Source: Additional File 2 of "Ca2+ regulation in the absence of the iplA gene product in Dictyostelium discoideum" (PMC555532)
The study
The authors compare wild-type Dictyostelium amoebae (strain Ax2) with an iplA- mutant, in which a gene resembling the IP3 receptors of higher eukaryotes is disrupted. They study calcium fluxes, and how disturbing calcium affects development, movement and chemotaxis.

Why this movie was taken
It is one of three movies of spontaneous (basal) motility, made without a cAMP-filled capillary; the others show cells in plain H5-buffer and in 10 mM CaCl2. Here the cells were preincubated for 60 min with 10 mM EGTA, which chelates extracellular calcium and was used to lower the cells' calcium stores, and EGTA stayed present during filming. Left panel: wild type (label Wt); right panel: iplA-. Greyscale transmitted light, apparently phase contrast (not stated), with no fluorescent marker. Filmed about 5 h after induction of development (t5), one image every 15 s for 20 min (81 frames). Scale bar 20 µm in each panel.

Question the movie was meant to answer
What are the shape, pseudopod activity and movement of wild-type and iplA- cells in EGTA, and do the two strains differ?

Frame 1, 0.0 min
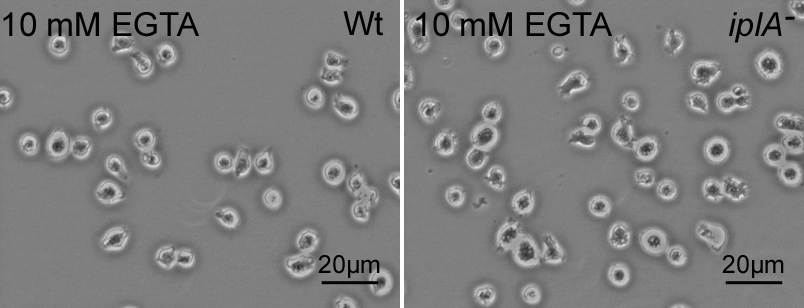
These Dictyostelium amoebae, starved for about 5 h, are at the stage when they normally become aggregation-competent: elongated, with actin polymerisation pushing pseudopods out at the front and myosin II contracting and retracting the rear. From other work, cytosolic Ca2+, supplied by influx across the plasma membrane and release from stores, is thought to tune this cycle, and its rises depend mainly on the IP3-receptor-like IplA (PMC11274586). EGTA removes external Ca2+ and should run down the stores, so the movie asks how much shape and basal motility persist when Ca2+ is scarce, and whether losing IplA makes this worse.

After an hour in EGTA, both strains are poorly polarised. Most cells are compact and round, with the bright phase halo of thick, weakly spread bodies, and only a minority are wedge-shaped or elongated. In the plain-buffer companion movie, most cells of both strains lie flat with thin halos, so the rounding goes with EGTA rather than with loss of IplA. The cortex is not silent, though: several iplA- cells in the close-up carry small, ragged projections, and some wild-type cells are tapered. Cells touch in pairs and small groups, but neither strain has formed streams. The iplA- field is more crowded and includes some larger cells, possibly just sampling or spreading. Rounding probably reflects weakened polarity or adhesion; one frame cannot show whether these cells move.

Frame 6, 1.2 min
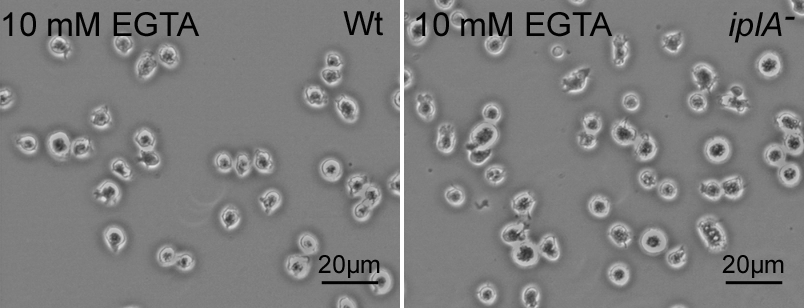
Actin-driven protrusion still works in both strains with Ca2+ scarce, but it produces little net movement. Over 75 s most cells shift by only a fraction of their length. Several wild-type cells reshape almost in place: one smooth round cell becomes wedge-shaped, while tapered and elongated neighbours round up.

The iplA- cells do much the same. In one touching pair, the larger cell loses its flank spikes and roughens its upper edge instead, as its partner pushes a small projection outward. A nearby tapered cell becomes round within about half a minute. One large mutant cell starts with a clear, organelle-poor lobe, which granular cytoplasm fills within 15–30 s; bright vacuole-like bodies appear later.

Protrusions that change site this quickly suggest that the missing step is holding one dominant front, or gripping the substrate, rather than building actin. The widest-haloed mutant cells barely change, so activity varies between cells. No clear strain difference in displacement is visible yet.

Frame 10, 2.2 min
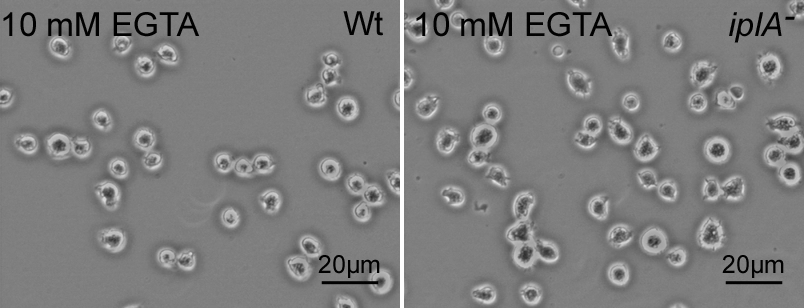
Single protrusions are now traceable, and most are short-lived. One iplA- cell pushes a ragged front toward a neighbouring pair over about 30 s, then largely takes it back within the next 15 s, so its body gains little ground. Actin can evidently build a pseudopod with Ca2+ scarce; what probably fails is anchoring it, or keeping signalling focused there.

Failure is not universal. A small mutant cell changes from round to spiky and tapered, shifting slightly toward its extended side, and another keeps one flattened, spiked flank for about 30 s. In a mutant cluster, one cell elongates toward its neighbour. A smooth, wide-haloed mutant cell also becomes ragged, so my earlier note made such cells sound too fixed: some may just be resting.

Several tapered or oval wild-type cells round up, while a few others elongate. The mutants look more ragged here, but neither strain travels far, so this is not yet a convincing difference in motility.

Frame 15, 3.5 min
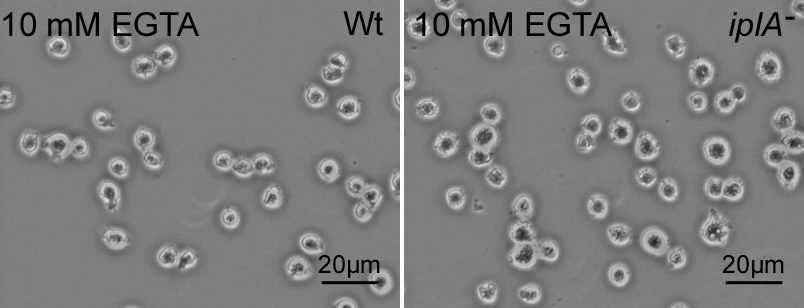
Polarity keeps appearing and collapsing in both strains: actin builds protrusions, but few become a front that carries the cell away. One small iplA- cell goes from round to star-shaped, with several projections at once, in about 30 s. It then keeps fewer of them and becomes wedge-shaped, moving only a fraction of its length. Competing protrusion sites would explain this, with no single pseudopod suppressing the rest. A larger mutant cell above the field's centre loses its pointed end and becomes round and bristly, while a flattened mutant cell with a clear margin rounds up and refills with granules. Near the scale bar, another large one throws out a broad ragged front, then tapers at a different site.

Wild-type cells behave similarly. One stretches along its neighbour for about 15–30 s and then shortens, while another elongates steadily and narrows at one end, so some polarity survives.

Several mutants round up as some wild-type cells elongate, which weakens my earlier impression that the mutants are more ragged. Low Ca2+, rather than loss of IplA, probably dominates, since both strains lie flatter and travel farther in the plain-buffer companion movie.

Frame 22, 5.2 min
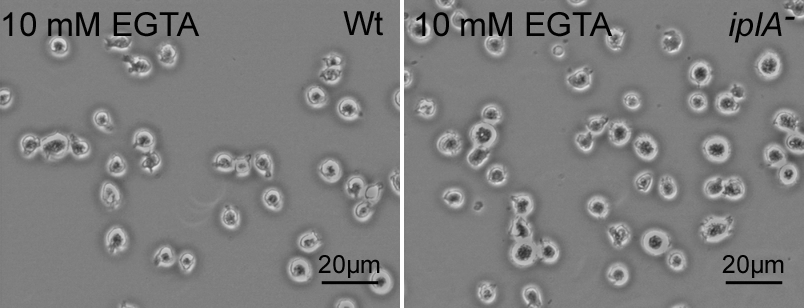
Cells of both strains keep reorienting their protrusions without translocating. The large iplA- cell near the scale bar loses its ragged point and bright vacuole-like bodies by 4.0 min, then swings its long axis by about 60° between 4.5 and 5.2 min and roughens a new end, its centre almost still. In a touching mutant pair, one cell's cytoplasm clears and its margin frays, then partly gathers again, so activity can flare without breaking the contact. A tapered mutant neighbour rounds up, while the wide-haloed cell above the pair stays mostly quiet.

Wild-type cells reshape too: in the row of three, the middle one becomes pale and squared between its neighbours, and a clustered cell later clears similarly. Organelle-poor areas are therefore not peculiar to the mutant; probably they are thinly spread or actin-rich regions that exclude organelles.

Two wild-type pairs separate slightly, but other contacts persist in both strains. In other work, developing cells acquire chelator-resistant gp80 contacts from about 4 h (PMC3084204), which may explain those that hold.

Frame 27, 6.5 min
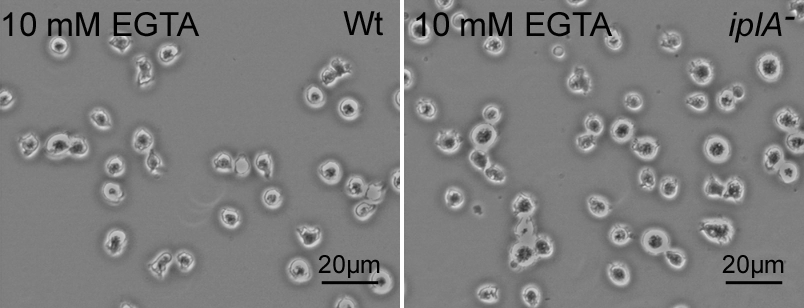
Contacts as well as cortical activity now shape these cells. In the iplA- cluster, the cell caught between two round neighbours progressively loses its dark granular centre and thins into a pale bridge while still touching both. It is probably spreading or being stretched, squeezing organelles aside. The large round cell below, smooth at first, frays along its free edge by about 6.0 min, then shows a small rounded knob. This could be a pressure-driven bleb, but a passing fragment is possible. Its side neighbour becomes wedge-shaped, then rounds up against it.

A lone mutant nearby extends a point, withdraws it within about 30 s and re-elongates elsewhere, again without travelling far. Another mutant closes a short gap and lengthens against its neighbour, so limited displacement remains possible.

In the wild type, one isolated oval cell clears, then refills and rounds up within a minute. Clearing therefore needs neither contact nor loss of IplA. Two other wild-type cells elongate, one bending, so brief polarity persists in both strains.

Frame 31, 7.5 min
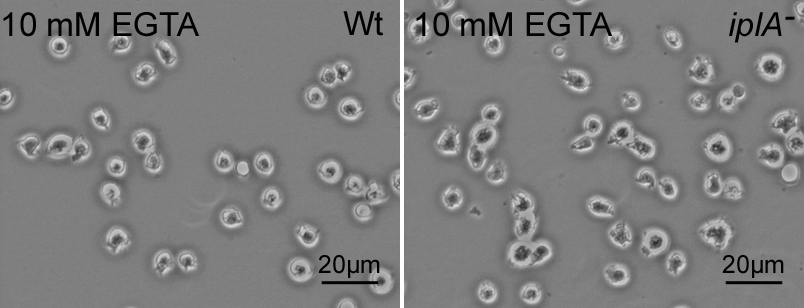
Clearing of the cytoplasm proves reversible, and contacts still form in EGTA. In the iplA- cluster, the pale bridging cell regains its dark granular centre by about 7.0–7.2 min while touching its neighbours, so it was not being pulled apart. The knob below it is no longer distinct. A wedge-shaped mutant and its larger neighbour roughen across a narrow gap, meet by 7.0 min, then stay joined as the wedge-shaped cell lengthens. In another pair, one mutant rounds up while its partner loses its dense granular centre and pales.

The wild-type cell in the row of three shrinks to a small, bright disc, and a mutant near the edge also becomes a smooth, bright disc. I earlier suggested thin spreading for that wild-type cell; rounding and loosening from the substrate, or a focus change, now fits better.

The quiet, wide-haloed mutant grows a short point, supporting rest rather than paralysis. Wild-type cells again both elongate and round up, with little travel.

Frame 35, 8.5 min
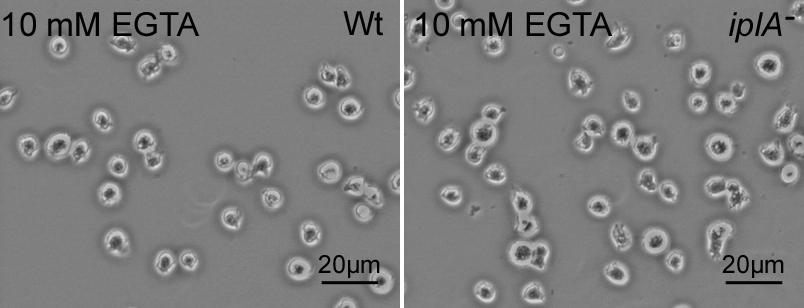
The large iplA- cell near the scale bar replaces several competing projections with one long axis. It begins as a ragged triangle, narrows at one end by 8.0 min, and by 8.5 min has a smooth, organelle-poor lobe opposite a granular, tapered end. The lobe looks like a front and the taper like a contracting rear, but its centre barely moves, so polarity is forming without proven traction.

In a touching mutant pair, the pale partner regains its granules within about 15 s, then extends a ragged end away from its neighbour, which lengthens across the contact. Adhesion holds while both reshape, perhaps limiting travel.

The smooth, disc-like cells recover: the mutant one shrinks and regains a small dark centre, while the wild-type one regains internal texture and meets its neighbour. They were evidently not dead; temporary rounding or a focus change remains possible.

The quiet mutant loses its point and becomes rounder. Two wild-type cells close a gap, so short displacements persist in both strains.

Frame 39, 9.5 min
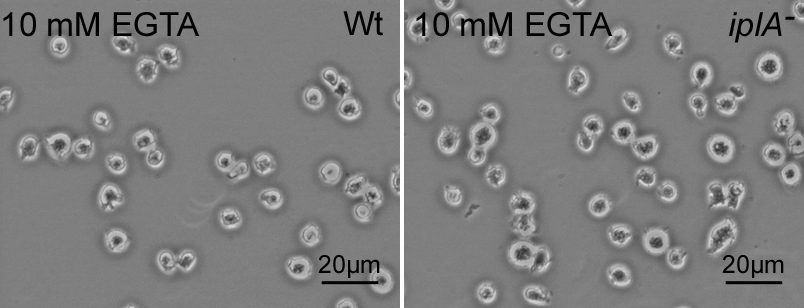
The large iplA- cell near the scale bar now keeps one axis for about a minute instead of dropping it. Its clear lobe turns ragged within about 15 s and fills with granules, while the opposite end stays tapered. The axis tilts but the centre barely advances, so loss of polarity cannot be the only limit here; weak grip is a likely second one.

In the touching mutant pair, one cell pushes a projection along its neighbour and both lengthen side by side, which suggests the contact guides where they extend. A round mutant above grows a thin stalk ending in a small knob, possibly a bleb. The bridging cell in the cluster goes pale again and refills within about 30 s, so clearing recurs. The disc-like mutant regains its dense centre, confirming recovery.

Wild-type cells make short moves too. The recovered middle cell stretches against one neighbour and leaves the other, a separate pair meets by pointed ends, and another cell shifts a few micrometres to join a third.

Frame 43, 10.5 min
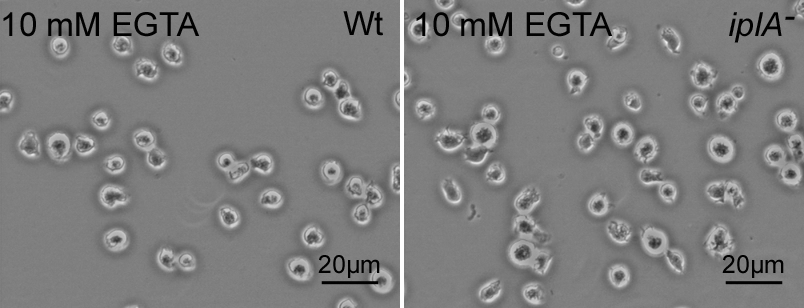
The large iplA- cell near the scale bar loses the axis it had held for about a minute: bright vacuole-like bodies reappear by 9.8 min, the axis turns more upright, and by 10.5 min the cell is short and ragged all round. Even a sustained polarity ends here without clear travel, consistent with my weak-grip guess.

Retraction is also quick. A mutant above takes its stalked knob back into the body by about 10.0 min, so the knob was its own extension. Another throws out one stubby, dark-tipped projection at 10.0 min and is round and bristly 15 s later. In the touching pair, one cell rounds up while its partner bends an arm away, still attached, so contact does not simply align them.

Other mutants elongate against neighbours, and the bridging cell pushes a new side projection. In the wild type, one cell grows a side lobe, another stretches to rejoin the pale middle cell, and a touching pair separates. Both strains thus rearrange locally, although the mutants reshape more from frame to frame, as they have since about 5 min.

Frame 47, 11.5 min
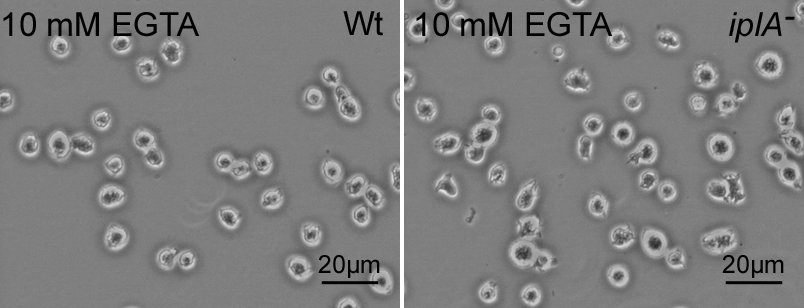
The iplA- cells keep starting fronts that compete and are quickly taken back. A bristly mutant extends a knobbed projection by 10.8 min, has two or more by 11.0 min, broadens on one side, and is round and bristly again by 11.5 min, barely displaced. Just below, one with a small partner pushes out a ragged front and largely withdraws it within about 45 s. The large cell near the scale bar swings its long axis again, from upright to crosswise, in about 30 s. Probably front signalling re-ignites at new cortical sites, with too little grip to turn protrusion into travel.

Some asymmetry lasts longer: a round mutant in a pair grows a point away from its partner by 10.8 min and still has it at 11.5 min. Contacts can also end, as a flattened mutant rounds up and leaves its neighbour. Two wide-haloed mutants stay quiet.

In the wild type, one clustered cell clears and refills within 30 s, while the pale middle cell shortens between its neighbours. Wild-type reshaping looks milder here, but neither strain migrates.

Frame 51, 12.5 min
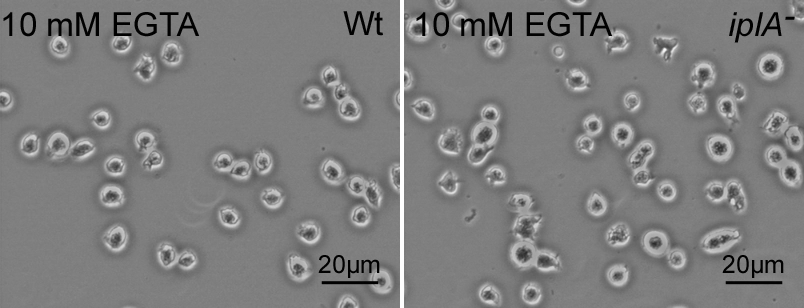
Some iplA- cells now carry protrusion one step further, moving cytoplasm into the new front. In one with a ragged arm, granules enter the arm by 12.0 min and the whole cell becomes a long, smoother body reaching its neighbour by 12.5 min. Grip or cortical contraction can therefore sometimes make the body follow, so my weak-grip guess should not be read as complete failure.

The small partner of the large round mutant fills with granules by 11.8 min and keeps one point facing away from the contact, while the large cell near the scale bar keeps its crosswise axis and lengthens. Elsewhere fronts still compete: a mutant near the top becomes three-pronged.

Contraction can be equally strong. A tapered mutant shrinks to a small, smooth disc by 12.0 min, touching the cell below, then regains granules and spreads crosswise within 30 s.

In the wild type, one upper cell clears and becomes ragged, and a clustered cell sharpens into a spindle, but most change little. The livelier mutant cortex persists without sustained migration.

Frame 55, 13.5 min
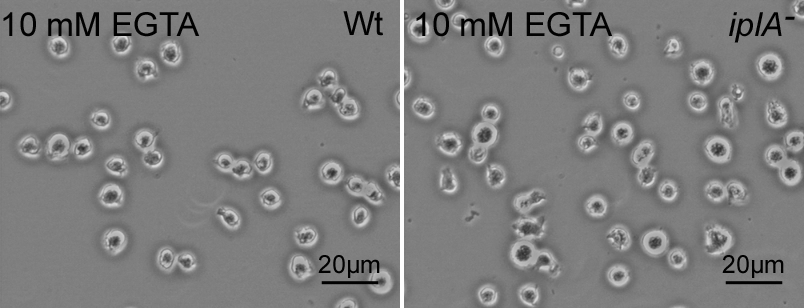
The iplA- cells show both outcomes of protrusion: cytoplasm flowing into a front, and a front collapsing. One mutant with a ragged projection lengthens it by 12.8 min. At 13.0 min its old body is small and clear, with granules at the projecting end, and by 13.5 min the cell is one pale, elongated body. Cortical contraction probably drives this flow, as in the arm-bearing cell earlier, and again the gain is less than a cell length.

Collapse is as fast. The three-pronged mutant folds into a small, compact cell within about 45 s. The large cell near the scale bar, crosswise since about 10.8 min, shortens by 13.0 min and is broad and ragged by 13.5 min, the second sustained axis it has lost without travelling, after about two minutes. A flattened mutant leaves its neighbour and briefly points elsewhere, while the wide-haloed cells stay quiet.

In the wild type, several tapered or ragged cells round up, and one isolated cell extends a narrow end. Polarity remains unstable in both strains, and the mutants no longer clearly change more between frames than the wild type.

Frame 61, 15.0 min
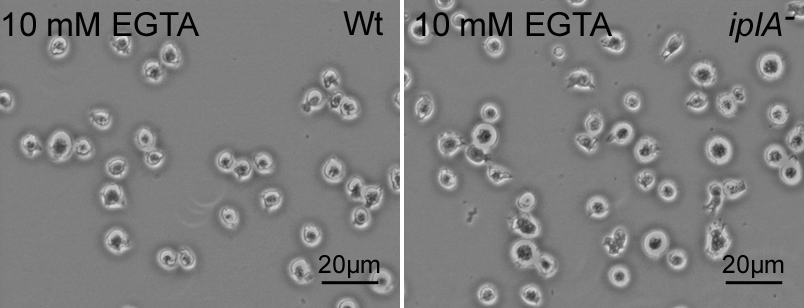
Both strains are still able to break symmetry from a rounded state, and in the iplA- cells this starts abruptly. One small mutant near the top withdraws its ragged projection, is compact by 14.2–14.5 min, then becomes a spindle within about 30 s. A wide-haloed round mutant pushes out a point from about 14.2 min and lengthens it through 15.0 min while its dense body stays put, further evidence that such cells are resting. Local actin assembly probably restarts in a patch of cortex before the rest of the cell is recruited.

Contacts also turn over. A pale, elongated mutant rounds up, regains its dense centre and parts from its lower partner. Another sends a thin arm toward the large cell near the scale bar, which lengthens upright again, its third axis.

In the wild type, a knobbed spindle rounds up and pales, and one paired cell becomes a clear disc by 14.2–14.5 min, then regains granules. Another shifts about 3 µm toward a neighbour. The two strains now change shape about equally from frame to frame, so the mutants' livelier spell has passed, and neither strain migrates.

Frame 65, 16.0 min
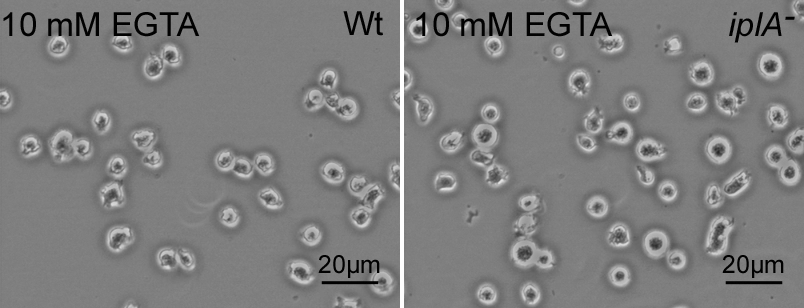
In two touching iplA- cells, the granular cytoplasm clears while the cortex keeps making protrusions. In the lower one, a smooth, organelle-poor region appears beside the granules by 15.2 min and nearly fills the cell by 15.8. Its small companion above also pales, then regains a dark centre. Thin, dark projections come and go at their edges within 15–30 s. A bright, rounded body with thin projections argues against my early idea that clearing means thin spreading; the body is probably thick and partly rounded off the substrate, although a large vacuole or bleb is possible.

The bridging mutant extends to its lower neighbour and then pulls back, while that tapered neighbour becomes round and bristly. Near the top, the new spindle collapses to a pale disc, but the large cell near the scale bar keeps its third axis and becomes longer and smoother.

Two wild-type cells close up and touch, and others elongate. Both strains still reshape locally without sustained migration.

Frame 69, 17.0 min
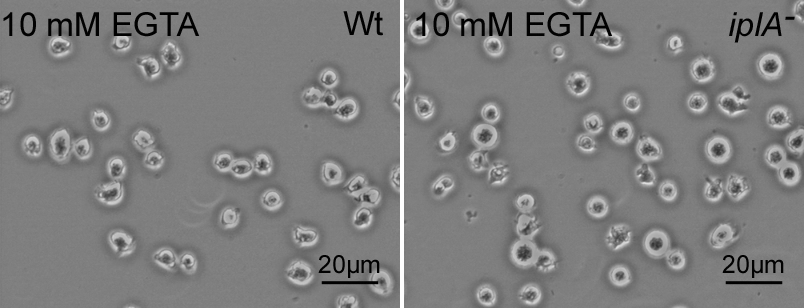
The iplA- cells lose axes as readily as they build them, and three neighbours near the scale bar do so within the same minute. The large one gives up its third axis: its granules condense centrally by 16.5 min, and by 17.0 min it is a short, pale oval, its centre almost unmoved. The smooth, elongated cell above frays into a fan by 16.5 min, then becomes round and bristly. Its partner rounds up and clears by 16.2 min, regains granules by 16.8 min, and pushes out a new projection. Cortical contraction probably shortens the body, and actin then restarts at several sites. Their shared timing could be coincidence or a local signal; this movie cannot tell.

Another mutant refills with granules by 16.2 min, then extends a dark knob that reaches its upper neighbour, while a stalked cell retracts its knob and rounds up.

In the wild type, one spindle rounds up, a round cell becomes wedge-shaped and an upper pair parts slightly. Neither strain migrates.

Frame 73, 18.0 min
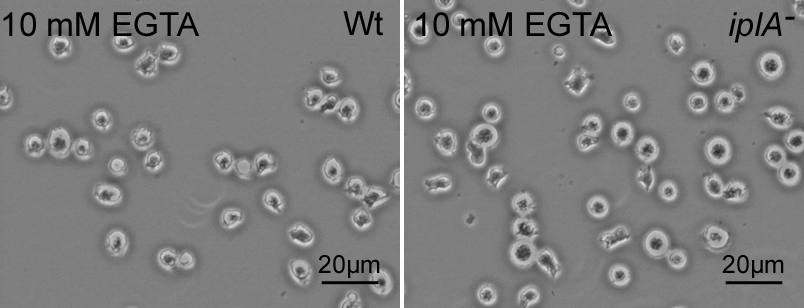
Clearing and refilling of the cytoplasm recurs in both strains. The large iplA- cell near the scale bar loses nearly all its visible granules by 17.5 min while thin, dark projections still fringe its rim, then regains a granular centre by 18.0. Its cortex stays active throughout, so clearing is not a shutdown. In the wild type, the middle cell of the row of three becomes a smooth disc again, and another cell does so as it parts from its lower neighbour, which elongates crosswise.

Symmetry breaking also continues in the mutants. The cell that had touched its upper neighbour retracts its knob, is round and bristly at 17.5 min, and becomes a two-pointed spindle within 30 s. A ragged star-shaped cell draws out crosswise by 17.5 min and keeps that axis, its centre barely moving. Actin probably restarts at new cortical sites, with opposing ends pulling against each other. One mutant elongates against a round neighbour, but neither strain migrates.

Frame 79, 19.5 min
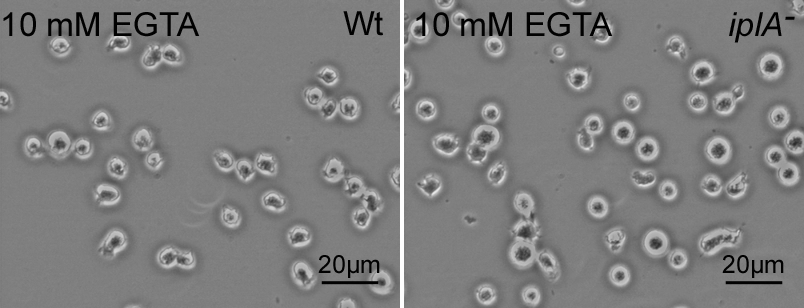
The large iplA- cell near the scale bar goes from rounded to strongly polarised. Its bright halo gives way to a low-contrast, ragged margin by 18.5 min as its granules scatter, suggesting that it re-spreads on the substrate. It then draws out crosswise within about a minute, ending roughly 15 µm long with granules along its length. Both ends extend while its centre shifts only a little, so this fourth axis is stretching more than travel, probably with neither end yet acting as a retracting rear.

One small, isolated mutant does travel. It pushes a broad, two-cornered ragged front while its smooth opposite edge follows, carrying its centre about 3 µm in 90 s. Front and rear can therefore still be coupled with Ca2+ scarce and IplA missing, though this cell is an exception.

Other mutant axes fail or turn. The star-shaped cell that had drawn out shortens into a small, pale, ragged body, the upright spindle frays and re-forms crosswise, and a touching pair parts as one partner rounds up.

Wild-type clearing reverses too: three pale discs, including the middle cell of the row of three, regain granules by 19.2–19.5 min, while two others briefly pale and refill. The wild type now changes at least as much as the mutant, and most cells of both strains stay in place.

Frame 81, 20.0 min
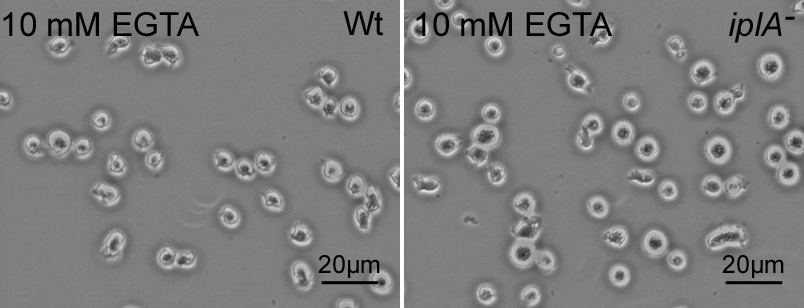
The large iplA- cell near the scale bar now behaves like a migrating amoeba. Its ragged end advances and its smoother opposite end follows, moving the whole body about 2–3 µm in 30 s while shortening only slightly. One end has become a retracting rear, as in the small isolated mutant, which lengthens its ragged front further. The machinery for coordinated travel thus survives low Ca2+ and loss of IplA, though half a minute cannot show that the large cell's run lasts.

Other mutants re-polarise just as abruptly. A bristly one near the top sprouts several projections by 19.8 min and resolves into a spindle by 20.0. The pale, formerly star-shaped cell swings its point sideways and refills with granules. Elsewhere an elongated cell clears and rounds up against its neighbour, while the wide-haloed cells stay quiet.

Wild-type cells change no less, some lengthening and others rounding. Over 20 min, both strains in EGTA keep protruding but rarely sustain polarity or travel: most end about 1 µm from where they began. The isolated mutant gains about 11 µm, and one upper wild-type cell works its way about 15 µm around its neighbours. The mutants reshaped more from about 5 to 12.5 min but not afterwards, so the strains do not differ consistently.

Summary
Dictyostelium amoebae move by coupling actin-driven protrusion at the front, grip on the substrate and myosin II contraction at the rear. After an hour in EGTA, cells of both strains were mostly round and weakly polarised at 0 min. Their cortex stayed active, with projections appearing and retracting within about 15–45 s, but most cells ended only about 1 µm from where they began. Fronts competed or collapsed, as in the iplA- cell that became star-shaped by 3.5 min and the three-pronged one that folded up by 13.5 min. Polarity could still form: the large iplA- cell near the scale bar built and lost several axes (about 8.5–17 min), re-extended by 19.5 min, and moved 2–3 µm as a whole by 20.0 min. Two cells did travel: a small isolated mutant gained about 11 µm, and an upper wild-type cell moved about 15 µm around its neighbours. Contacts formed and broke, with some lasting throughout, but no streams appeared. Probably Ca2+ shortage weakens stable polarity and grip more than actin assembly itself, although neither Ca2+ nor adhesion was measured here. In other work, substrate adhesion already falls about tenfold in the first 6 h of development (PMC4172474), so these cells may have little grip to spare.

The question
The movie answers this largely. In EGTA both strains are mostly rounded, with some wedge-shaped, ragged or spindle-shaped cells; they extend short-lived pseudopods and barely translocate. Comparing 0.0, 10.5 and 20.0 min shows this best, since most cells and groups can be matched at nearly the same places. Median net displacement over 20 min is about 1 µm in both strains. In the plain-buffer and 10 mM CaCl2 companion movies, both strains lie flat with thin halos and travel several times farther, so the rounding and arrest go with EGTA, not with loss of IplA. The iplA- cells changed more from frame to frame between about 5 and 12.5 min, with knobs, arms and multiple points, but the strains were similar before and after, and the wild type was at least as active from about 15 min. This is therefore not a steady strain difference. The mutant field is also more crowded and contains some larger cells, and one field per strain cannot establish equality.

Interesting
First, granular cytoplasm clears and refills within about 15–60 s in both strains (wild-type middle cell at 6.5 min; iplA- pair at 16.0 min; several wild-type cells near 18–19 min). This could be rounding off the substrate, organelle exclusion or vacuole swelling. I am confident it recurs, not of its cause. Interference reflection microscopy with organelle, actin and contractile-vacuole markers would separate these.

Second, activity differs sharply among iplA- cells, more than among wild-type cells: several wide-haloed ones hardly change, although one extended a point from 14.2 to 15.0 min, while the large cell near the scale bar repolarises repeatedly. Cell-cycle state, nuclear number, adhesion or residual Ca2+ could explain this. The spread is clear, the cause unknown. Tracking with nuclear and Ca2+ reporters would test it.

Third, some pairs stay joined while both partners reshape, though others part. EGTA-resistant adhesion, such as the gp80 contacts that appear from about 4 h (PMC3084204), may hold them and limit travel; this is only plausible. Comparing gp80-null cells and isolated cells in EGTA would test it.

